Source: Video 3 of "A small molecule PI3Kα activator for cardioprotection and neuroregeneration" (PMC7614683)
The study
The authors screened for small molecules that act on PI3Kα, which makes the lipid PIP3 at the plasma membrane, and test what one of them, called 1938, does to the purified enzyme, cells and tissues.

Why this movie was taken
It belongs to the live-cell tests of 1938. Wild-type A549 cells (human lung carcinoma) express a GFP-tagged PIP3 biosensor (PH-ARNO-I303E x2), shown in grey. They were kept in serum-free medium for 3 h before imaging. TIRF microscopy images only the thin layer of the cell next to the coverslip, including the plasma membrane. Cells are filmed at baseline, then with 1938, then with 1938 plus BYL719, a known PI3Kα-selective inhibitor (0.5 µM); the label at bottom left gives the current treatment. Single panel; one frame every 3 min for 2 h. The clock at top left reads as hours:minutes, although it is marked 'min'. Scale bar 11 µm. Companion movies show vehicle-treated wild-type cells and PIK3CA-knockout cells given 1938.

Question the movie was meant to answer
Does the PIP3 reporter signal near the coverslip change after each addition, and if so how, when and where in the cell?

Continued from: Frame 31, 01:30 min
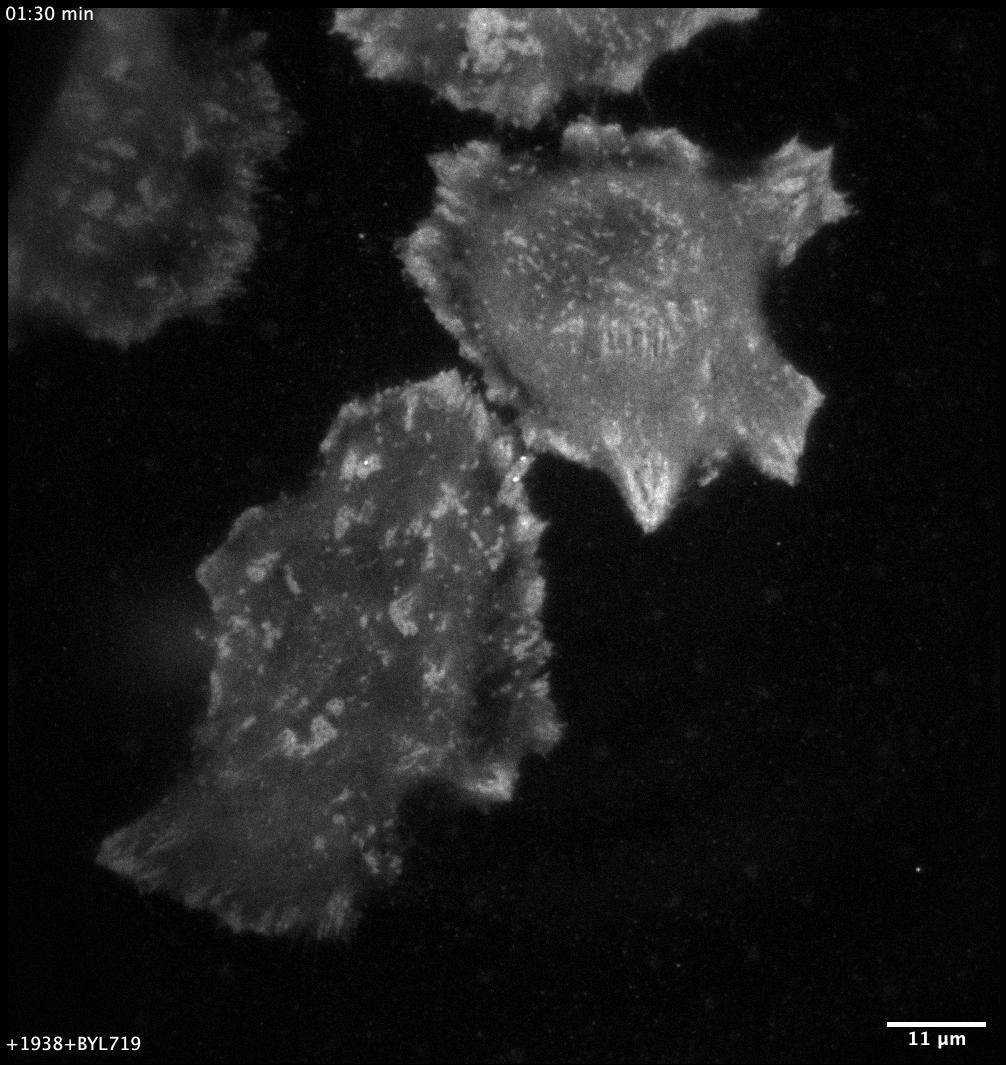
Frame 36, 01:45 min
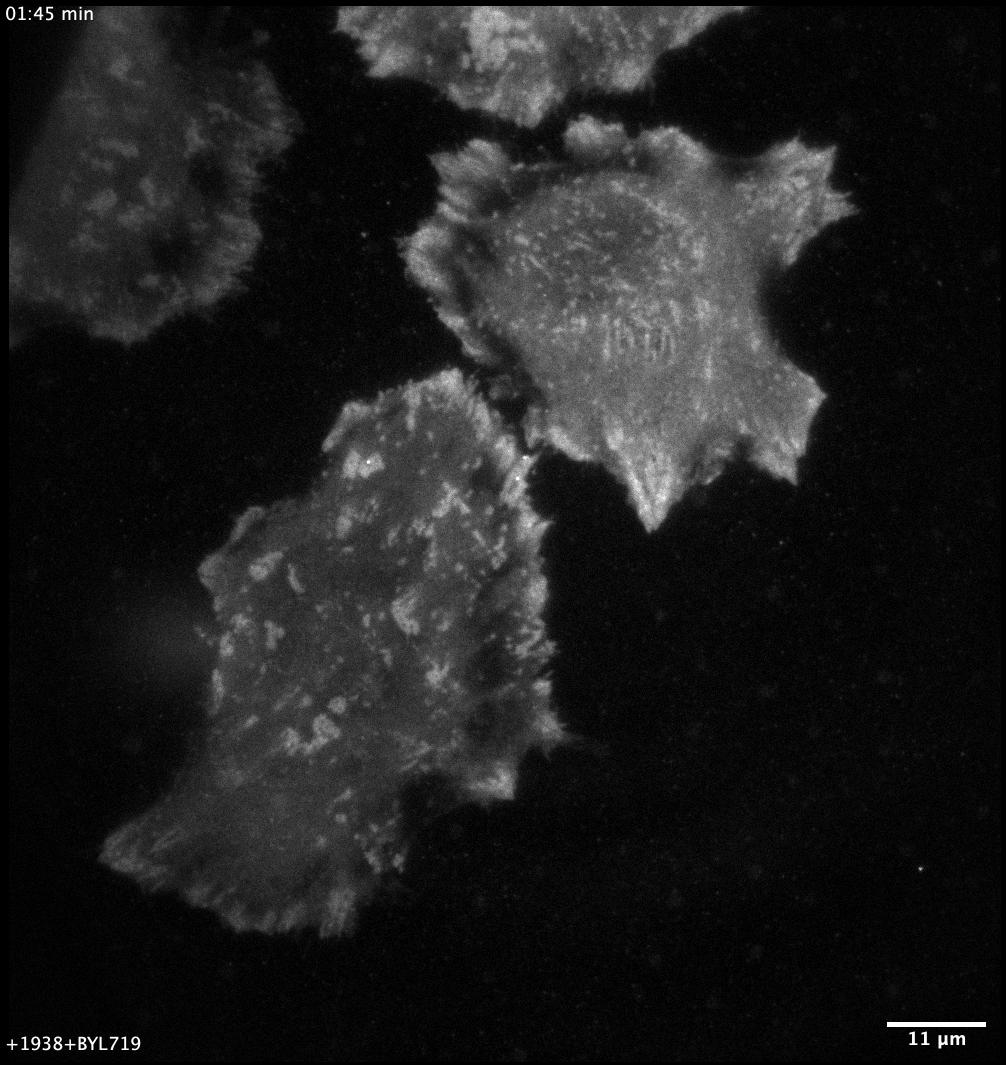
With BYL719 still present alongside 1938, the cells keep PIP3 reporter low for the full 15 minutes, with no rebound in any of them. The large swings seen under 1938 also stop: the angular cell's central patch never refills over its streaks, its far protrusion stays striated and its lower corners stay unsaturated. Those earlier swings therefore probably needed PI3Kα activity and were not membrane height changes alone. Most of the loss was complete by the first frame with inhibitor, which fits rapid PIP3 removal. Signal over the two larger cells now lies about 15% below its opening level, much as in vehicle cells by this time, so the movie gives little sign of a large resting PI3Kα-dependent pool.

The cells still remodel locally. In the angular cell, the dark zone behind the flank toward its neighbours widens steadily from 01:30, reaching about 120 µm² from about 75, probably as membrane lifts there, and the central streaks become less regular. The lower cell shows a faint, thin process at its side corner by 01:42, while most of its interior clusters hold position. These persistent clusters strengthen the view that much of the remaining pattern is PI3Kα-independent membrane contact or structure.

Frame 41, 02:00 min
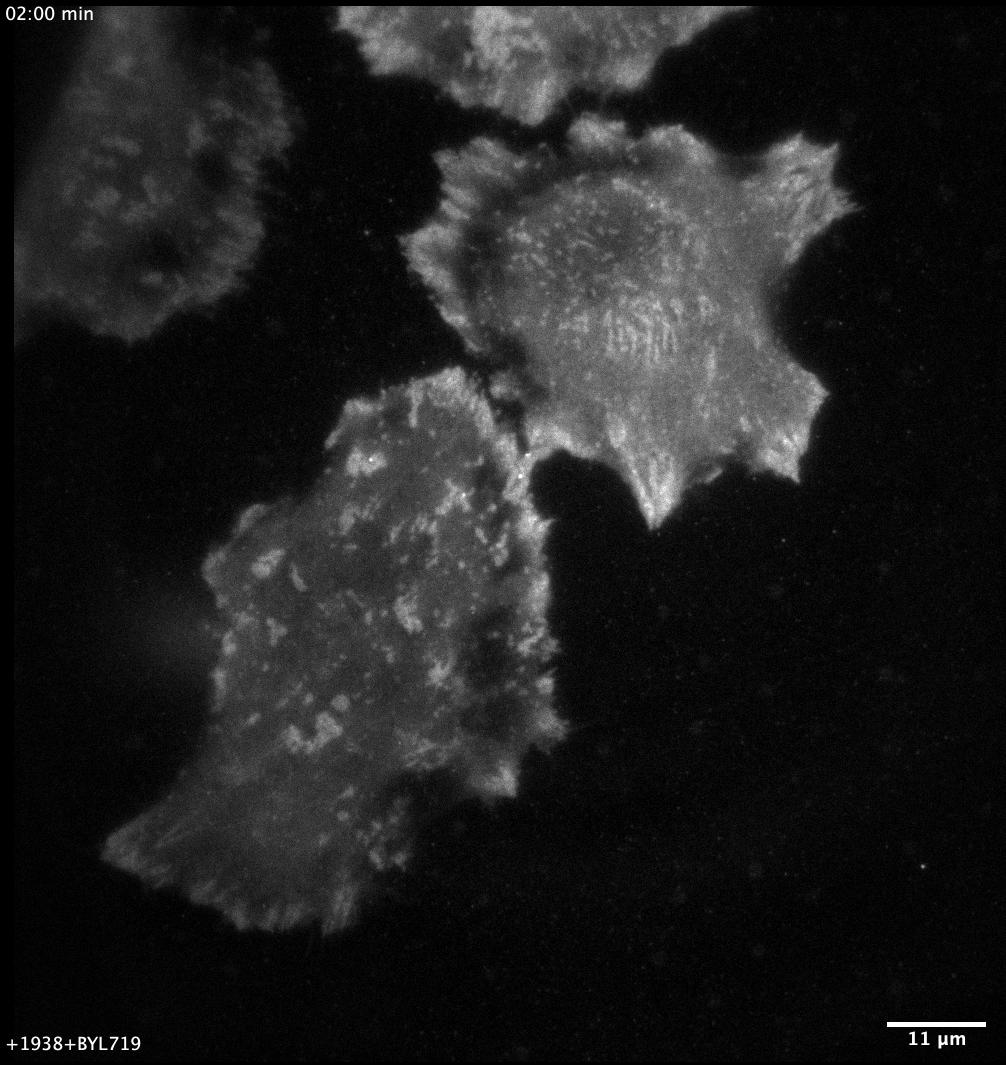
With BYL719 still present, the cells keep PIP3 reporter low to the end of the movie, half an hour after the inhibitor arrived, and no margin or central patch refills even though 1938 remains. Residual synthesis therefore probably no longer outpaces PIP3 removal, and 1938 cannot overcome the block at this dose. The sustained loss supports PI3Kα as the main source of the 1938-induced signal, and so do the companion knockout cells, which show no clear step when 1938 is added, though their reporter signal is dim.

The angular cell's central streaks shift slightly and by 02:00 form a more distinct parallel row, so their loss of order in the last note was temporary. Basal signal creeps up by only a few per cent, far less than the rise under 1938, suggesting that adhesions or membrane folds are rearranging without renewed PIP3 accumulation. The lower cell keeps most interior clusters in place, with slightly more distinct short streaks near its concave edge. Outlines barely change, so the cells stay attached and spread despite PI3Kα inhibition.

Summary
PI3Kα makes PIP3 on the inner face of the plasma membrane and phosphatases remove it, so the reporter follows the balance between them. From 00:00 to 00:27 the serum-starved cells kept a nearly steady basal pattern. By 00:30, the first frame with 1938, the reporter rose in all visible cells, by about 70% in the angular cell (most in its corners and centre), nearly 60% in the lower cell (most along its margins), and 30 to 40% in the two others. Synthesis had probably overtaken removal without added growth factor. The two main cells peaked near 00:45, more than 80% above baseline, then declined to about 50% (angular) and 33% (lower) by 01:27; the upper cell was back near baseline by about 00:40 and the upper-left cell nearly so by 01:27. Throughout, individual sites filled and faded, sometimes within 3 min. The upper-left cell extended and withdrew a small lobe (about 00:39 to 00:54), and the lower cell pushed out a reporter-rich lobe (about 00:57 to 01:06) and withdrew it by 01:18; outlines otherwise changed little. By 01:30, the first frame with BYL719, reporter fell in all visible cells and stayed low until 02:00, although 1938 remained. Many streaks and clusters resembling the baseline pattern persisted, so these probably mark adhesions, folds or close membrane contact rather than 1938-induced PIP3.

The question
Yes. The signal rises within one 3-min interval of 1938 (00:27 to 00:30), proportionally most at corners, protrusions and margins and in the angular cell's centre. It peaks about 15 min later and then partly fades, remaining raised in the two main cells until 01:27. It falls within one interval of BYL719 (01:27 to 01:30) to slightly below the opening level, much as vehicle cells do by slow drift, and remains there to 02:00. The companion movies support the cause: vehicle cells show no comparable step at the first addition and only about a 3% dip at BYL719, and knockout cells show no clear step with 1938, though these are dim and few. Saturation hides peak size, resting PIP3 remains unknown, and membrane height may exaggerate local differences.

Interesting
First, under 1938 PIP3 reporter swung locally, with regions of one cell changing in opposite directions, while its overall level slowly fell before any inhibitor. Vehicle cells lost only 2 to 3% over the same time, so bleaching alone is unlikely. Feedback between PI3Kα and phosphatases could explain both, but loss of compound could also explain the decline. The swings stopped with BYL719. I am moderately confident; faster imaging with a membrane marker, with and without PTEN, and a second dose of 1938 would test it.

Second, the lower cell's interior clusters held many of the same positions from 00:00 to 02:00, despite inhibition. Many also brightened under 1938, so some sites may carry both structure and PIP3. They could be adhesions, flat clathrin lattices or membrane folds. Their persistence is clear, their identity a guess; paxillin or clathrin markers and a reporter unable to bind PIP3 would help.

Third, nearly an hour of raised reporter brought only two obvious transient lobes, one in the upper-left and one in the lower cell, without broad spreading. In neurons, locally produced PIP3 is enough to induce filopodia and lamellipodia [PMC3737352], so these A549 cells may lack something else needed to sustain protrusion, such as Rac activation by receptors or adhesions. I am fairly sure of the observation but not the cause, since cells are few. A Rac sensor with 1938, with or without growth factor, would test it.

